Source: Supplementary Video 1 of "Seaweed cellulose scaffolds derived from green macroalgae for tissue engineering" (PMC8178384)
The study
The authors strip the cells from two green seaweeds, Ulva sp. (a porous matrix) and Cladophora sp. (a fibrous matrix), seed the remaining cellulose with mouse fibroblasts, and compare how the cells behave on each over several weeks in culture.

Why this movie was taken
It is live imaging of the Ulva scaffold 32 days after seeding. The cells are NIH-3T3 fibroblasts stably expressing GFP-actin (green, marks actin in the living cells; 488 nm laser). The scaffold, which carries no added coating, is detected by reflected light (633 nm), shown here in grey-white. Single panel, both channels together; a companion movie shows the cells only. Confocal time-lapse, 20x. Scale bar 50 µm. The frame interval and total duration are not stated, and no clock is visible in the frames seen. A small colour bar at lower right is not explained. The view appears to be a 3D rendering, so check whether the whole view shifts or tilts before reading a change as cell movement.

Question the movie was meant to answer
Where are the cells relative to the scaffold, and what do their shape and position do over time?

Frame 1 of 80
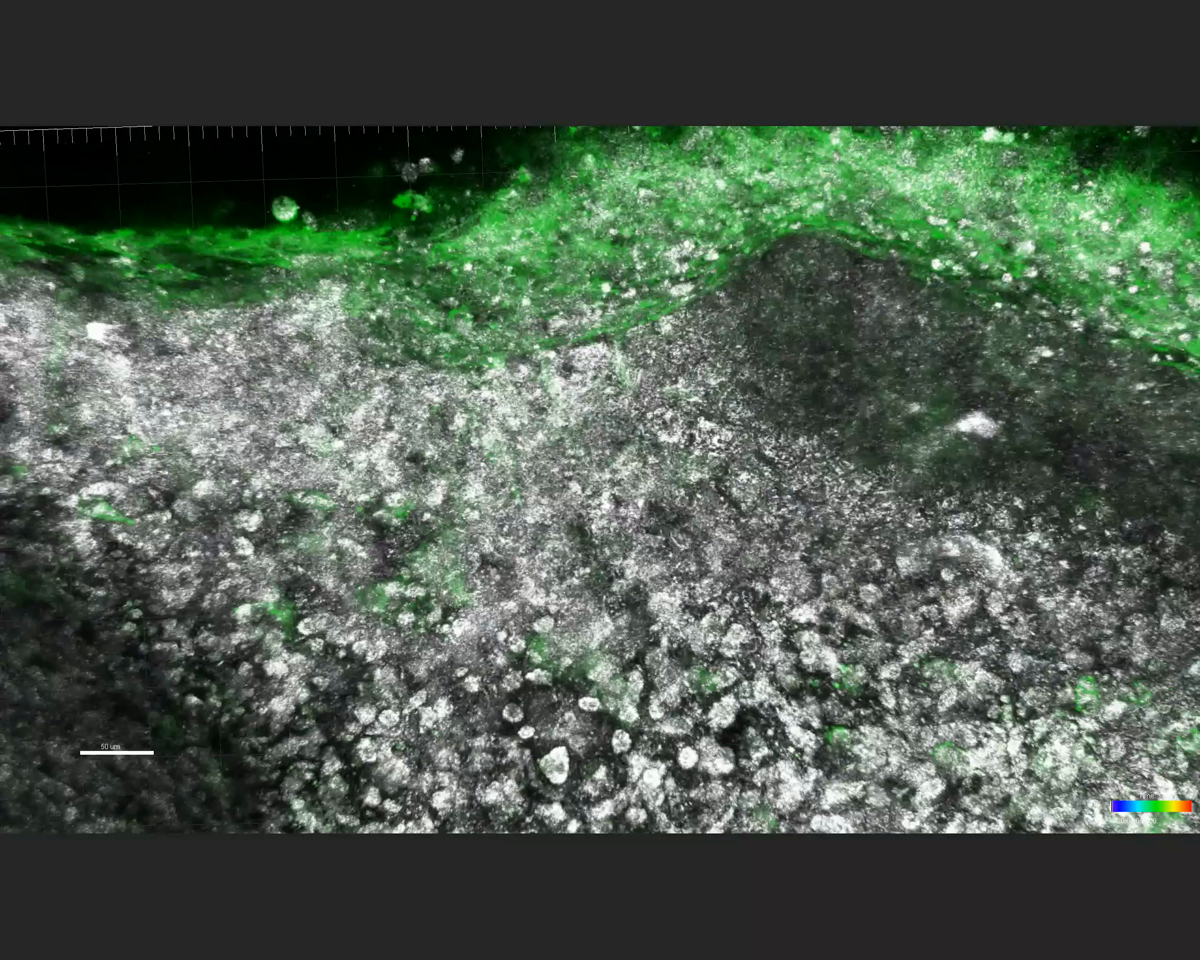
Mouse fibroblasts have colonised the cellulose left after Ulva was stripped of its own cells, and at day 32 they are far denser along its margin than across its interior. GFP-actin marks the living cells; reflected light shows the wall material, though cells and debris can reflect too. Fibroblasts normally grip a substrate through integrin adhesions, push out actin-driven protrusions and pull with actomyosin. Cellulose offers integrins no specific ligand and binds protein weakly, so matrix ligands or serum help cells attach (PMC6017284); on this uncoated matrix the cells probably use serum proteins and matrix they secrete.

Along the edge, spindle-shaped cells lie parallel to the margin in a nearly continuous actin-rich band, which broadens into a thick, crowded mass farther along. This alignment suggests that the edge and neighbouring cells guide their orientation. Over the scaffold, GFP-actin shows here only as patches and one clearly elongated cell, because bright wall reflection masks the rest: the cells-only rendering of the same recording shows roughly 20 well-spread interior fibroblasts, several spindle- or star-shaped, and thin processes reaching inward from the band. The many reflective rounded bodies, roughly 10–20 µm across, may be emptied algal wall compartments, but some could be rounded cells. Just off the edge, a round GFP-actin-bearing body is probably a weakly attached, dividing or dying fibroblast.

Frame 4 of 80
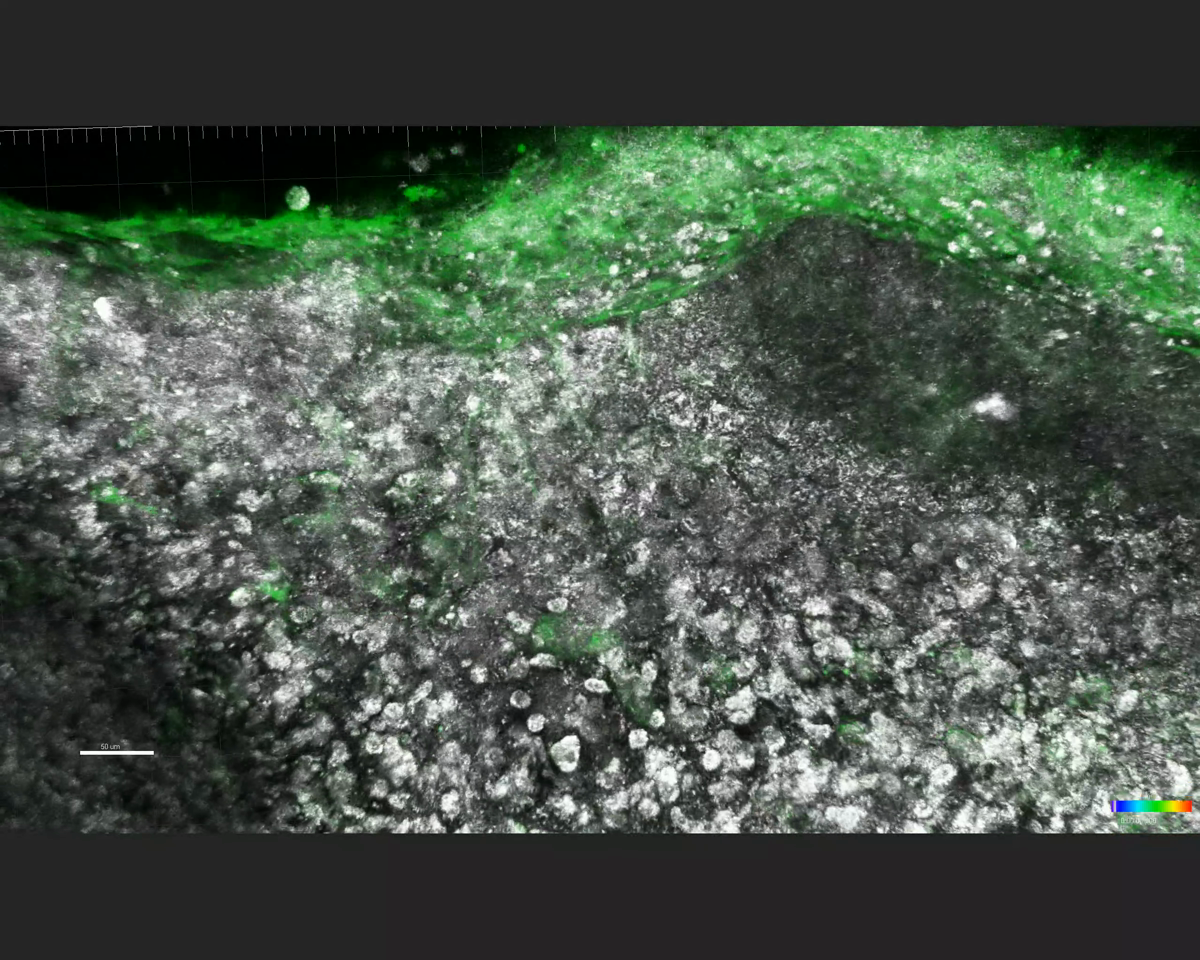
The fibroblasts mostly hold their places on the scaffold, and the main motion belongs to the construct as a whole. The marginal band, interior cells and reflective wall features all shift about 11–16 µm in the same direction while the reference grid stays fixed, so this is not collective migration. The shift is somewhat uneven, which fits drift with slight flexing or tilting of the soft sheet; cell traction could contribute but cannot be separated here.

Within that moving frame, the interior fibroblasts are starting to leave the imaged volume. The elongated one looks slimmer, but in the cells-only rendering its tail does not lengthen, and the spread cells deepest inside the margin dim and lose parts of their outline one after another. Wall texture beneath them changes over the same few frames, so sinking or tilting of the sheet explains this better than retraction of many cells at once.

An irregular GFP-actin-bearing body outside the margin also changes outline between frames. The round body travels with the edge and stays round, suggesting it is tethered rather than floating free; division or death remains unresolved. The marginal band keeps its alignment.

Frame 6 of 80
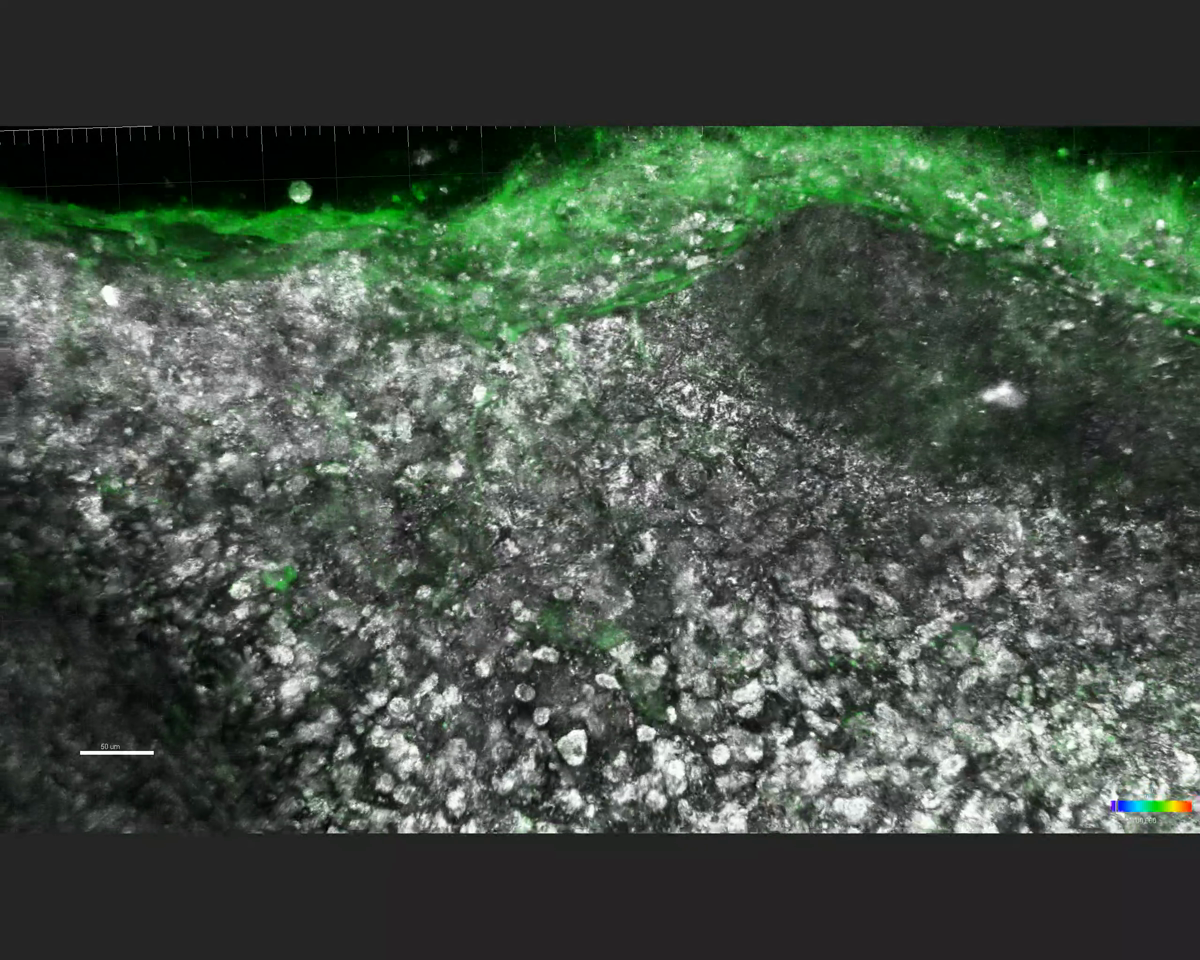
The fibroblasts are still carried by a moving, slightly deforming scaffold, with little sign of independent migration. Margin cells and reflective landmarks again shift together, by roughly 7–8 µm, and the round body travels with the nearby edge.

More interior fibroblasts pass out of the imaged volume. The elongated one first shows a gap between body and tail, then the tail disappears and only a faint remnant of the body remains. A nearby star-shaped fibroblast stays bright, arguing against uniform bleaching, but loses its slender arms and becomes angular beside the same reflective body. Retraction could look like this, yet several neighbours dim over the same frames, so a slice moving through spread cells is likelier than new spreading.

Outside the margin, the irregular actin-bearing body dwindles to small specks. Fragmentation or departure from the imaged volume could explain this. The marginal band remains continuous and aligned.

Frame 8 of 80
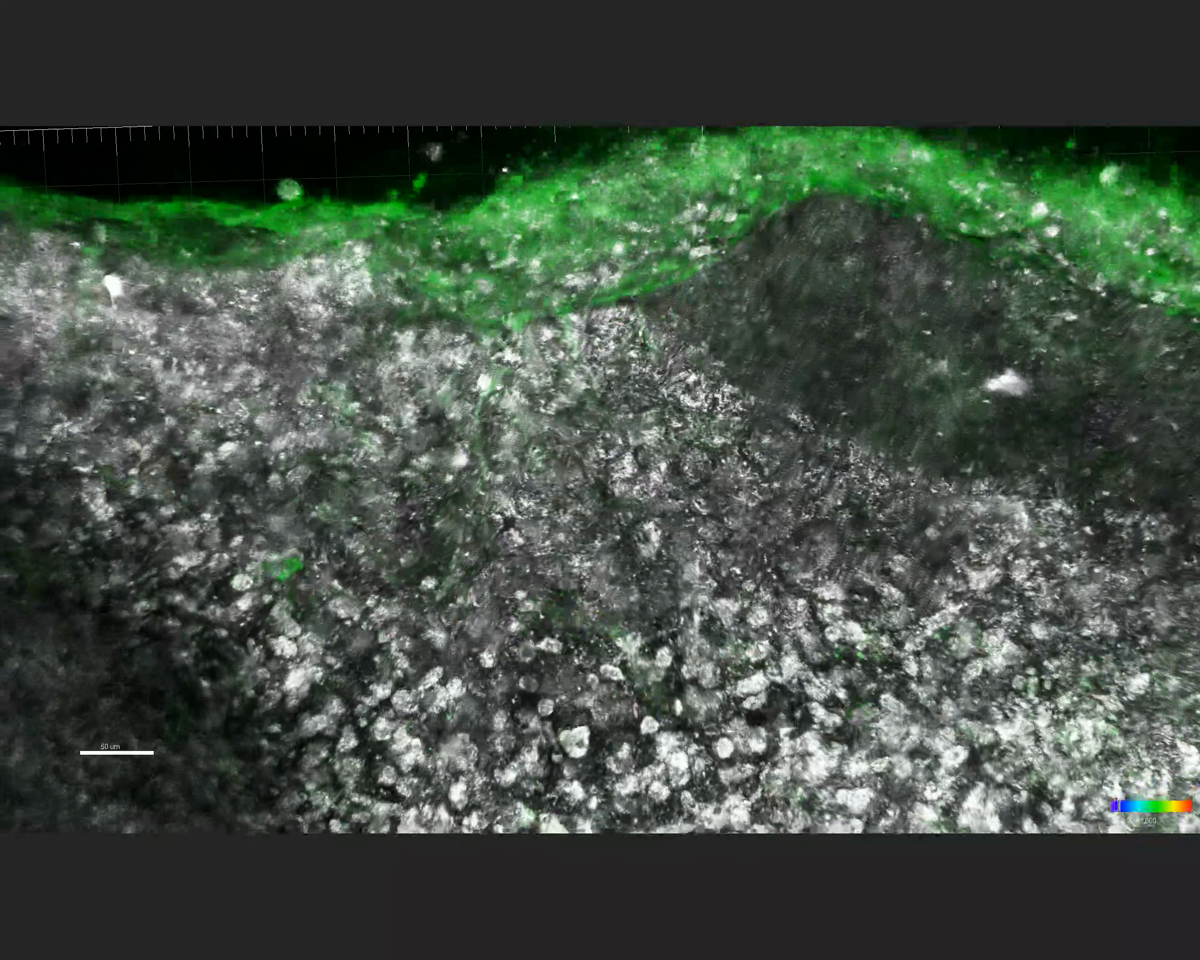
The attached fibroblasts keep their grip while the scaffold moves under them: margin band, interior cells and wall landmarks shift together again, by roughly 6–8 µm. The round actin-bearing body now behaves differently, sliding about 10 µm along the margin relative to nearby wall features as the gap to the edge narrows. It is probably loosely tethered or rolling, and nearby debris drifting the opposite way argues against one uniform current.

The irregular actin-bearing body outside the margin becomes compact and bright again, so fragmentation is less likely than cell reshaping or a change in imaged depth.

In the interior, two diffuse actin patches disappear while a thin strand leading inward from the margin becomes clearer; the cells-only rendering shows that strand already present, so it is unmasked rather than newly grown. The bright angular fibroblast shrinks to a wedge with only a few micrometres of displacement relative to its reflective neighbour, continuing the loss of its arms; this again fits a changing slice better than protrusion or migration.

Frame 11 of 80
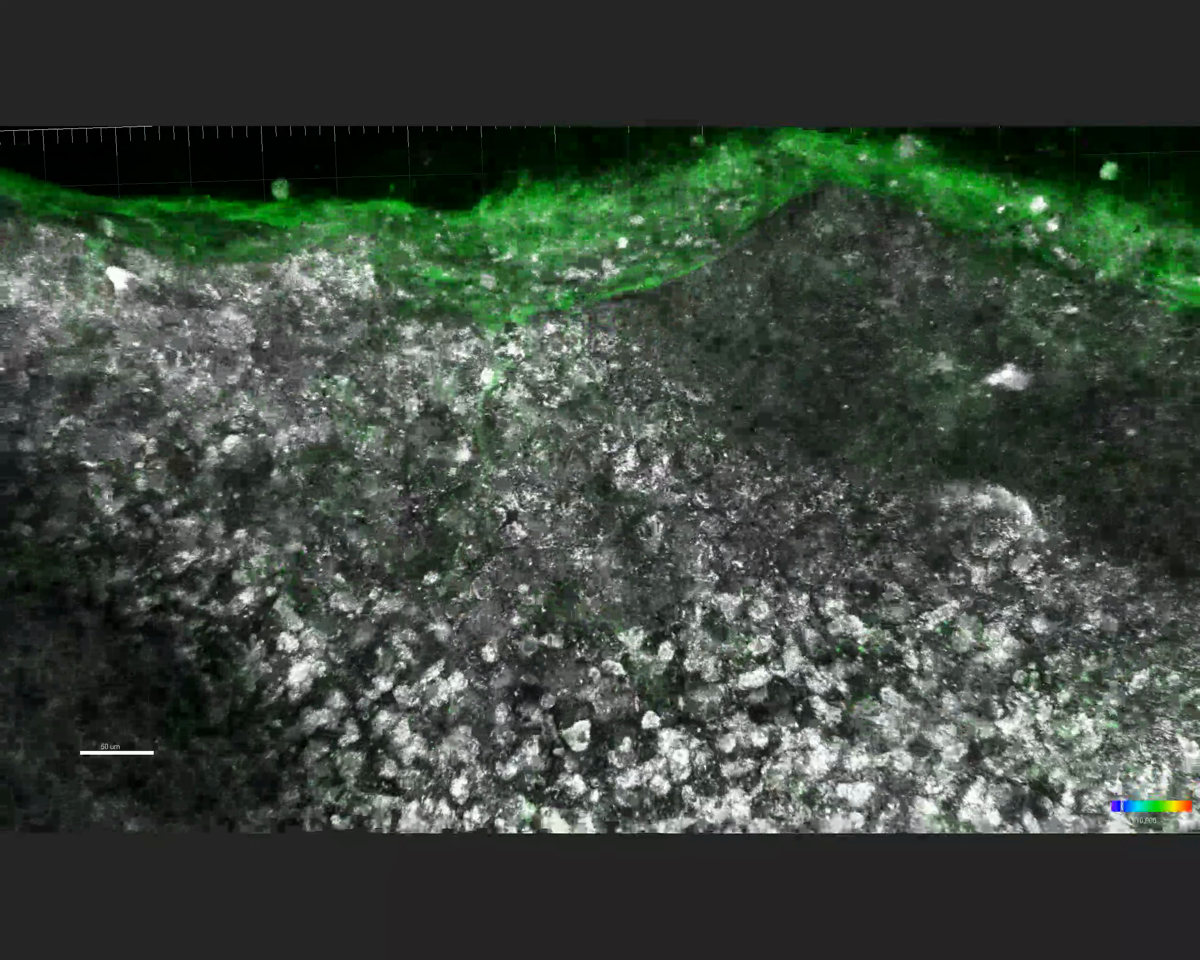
The fibroblasts keep their aligned, actin-rich band along the margin, but much of what disappears now is probably leaving the imaged depth as the soft sheet tilts or sinks. The angular interior fibroblast thins to a sliver and is then lost; its reflective neighbour and several other rounded bodies fade over the same interval. A cell rounding up or detaching would not dim wall material around it. In the cells-only rendering nearly all spread cells well inside the margin are now gone from view, while processes close to the band persist, as expected if the sheet has sunk most on its inner side.

The weakly reflective zone beneath the band also spreads inward while a curved reflective rim sharpens, again fitting a different level of the scaffold coming into view rather than loss of cellulose. Landmarks move sideways only about 4 µm.

Along the thick part of the band, diffuse GFP-actin recedes from the outer side by about 15–18 µm, leaving one compact cell or cluster standing apart almost where it was. Cell contraction could contribute, but depth change is likelier. The round body slips another 8 µm or so along the margin, still loosely held, while the irregular body vanishes again.

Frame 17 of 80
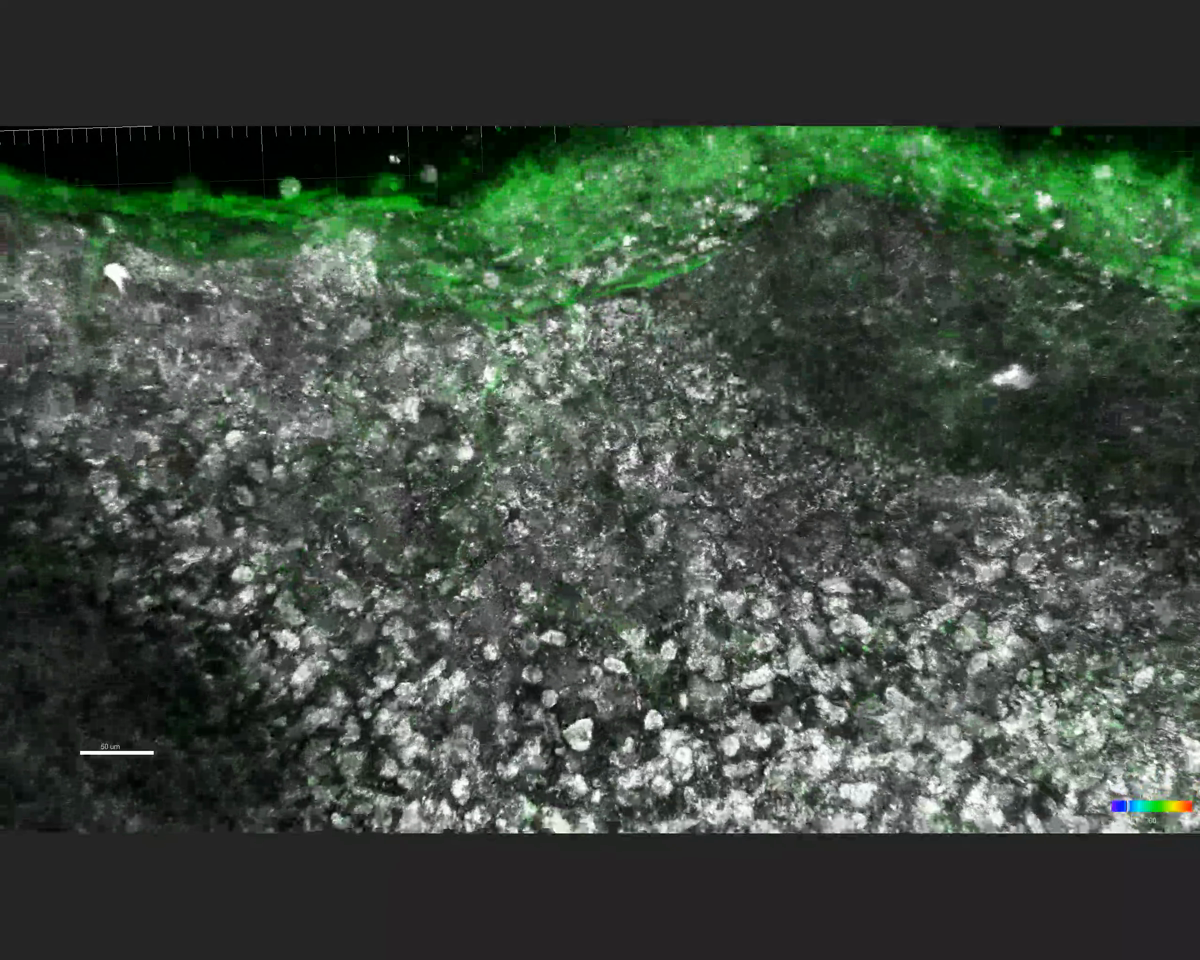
The fibroblast band seems to be spreading outward along its thick stretch, but its cells are probably coming back into the imaged depth as the soft sheet flexes. Diffuse GFP-actin gradually extends the outer side by roughly 15–22 µm and surrounds the compact cell or cluster left standing apart earlier, which itself barely moves. Over the same interval the curved reflective rim fades, and reflective wall texture re-enters part of the dark zone beneath the band. Wall and cells changing together, largely reversing the previous interval, argues against rapid outgrowth, though some cell respreading could add to it. In the cells-only rendering two short processes also reappear at the band's inner border, while the spread interior cells do not, so the return is only partial.

On the inner side, several parallel actin-rich strands become distinct, suggesting layers of aligned fibroblasts within the mass. Reflective landmarks shift only about 2–3 µm, so the sideways drift has nearly stopped. The round body creeps about 5–6 µm back along the margin, reversing its earlier slide, while another rounded body appears just outside it, probably a loose cell or debris; its origin is not visible.

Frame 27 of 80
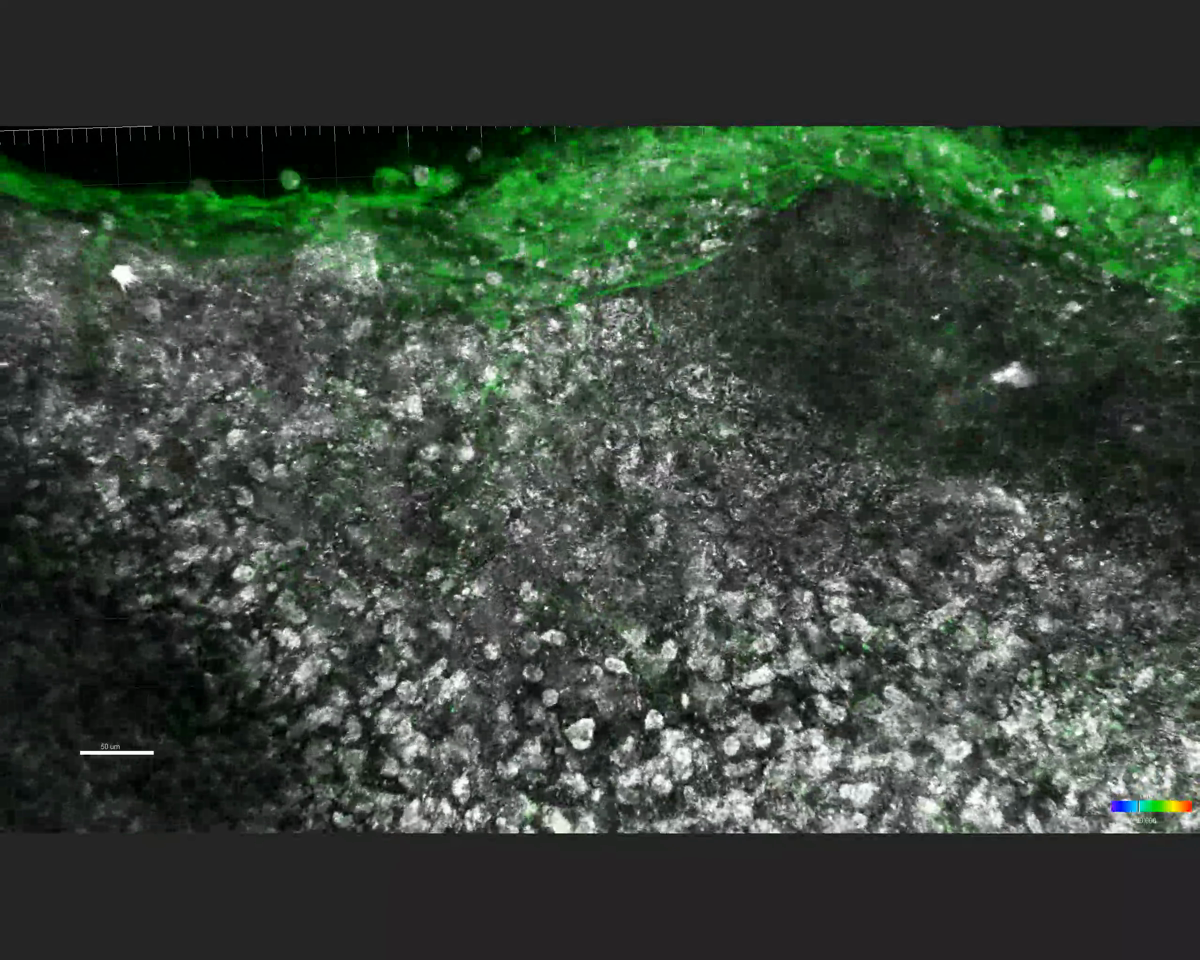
The scaffold has nearly stopped moving, so the fibroblasts' own activity can be judged better now. Large reflective landmarks in the interior hold position to within a few micrometres, yet small rounded bodies embedded in the thick actin-rich mass move about 8 µm inward, mostly early in the interval. They may be rounded cells or debris carried by contracting or rearranging neighbours, although local flexing of the mass could do the same.

The mass develops clearer wavy, aligned strands of GFP-actin, while its boundary with the weakly reflective zone stays put. The fibroblasts are therefore probably reorganising within their multilayer rather than invading the scaffold; a small depth change could also sharpen the strands.

Along the thinner margin, GFP-actin strengthens and a lumpy cluster becomes distinct beside the loose rounded body, perhaps cells bulging outward or coming into view. The original round body stays round and creeps about 5 µm outward, still near the edge. Interior actin patches show no clear migration.

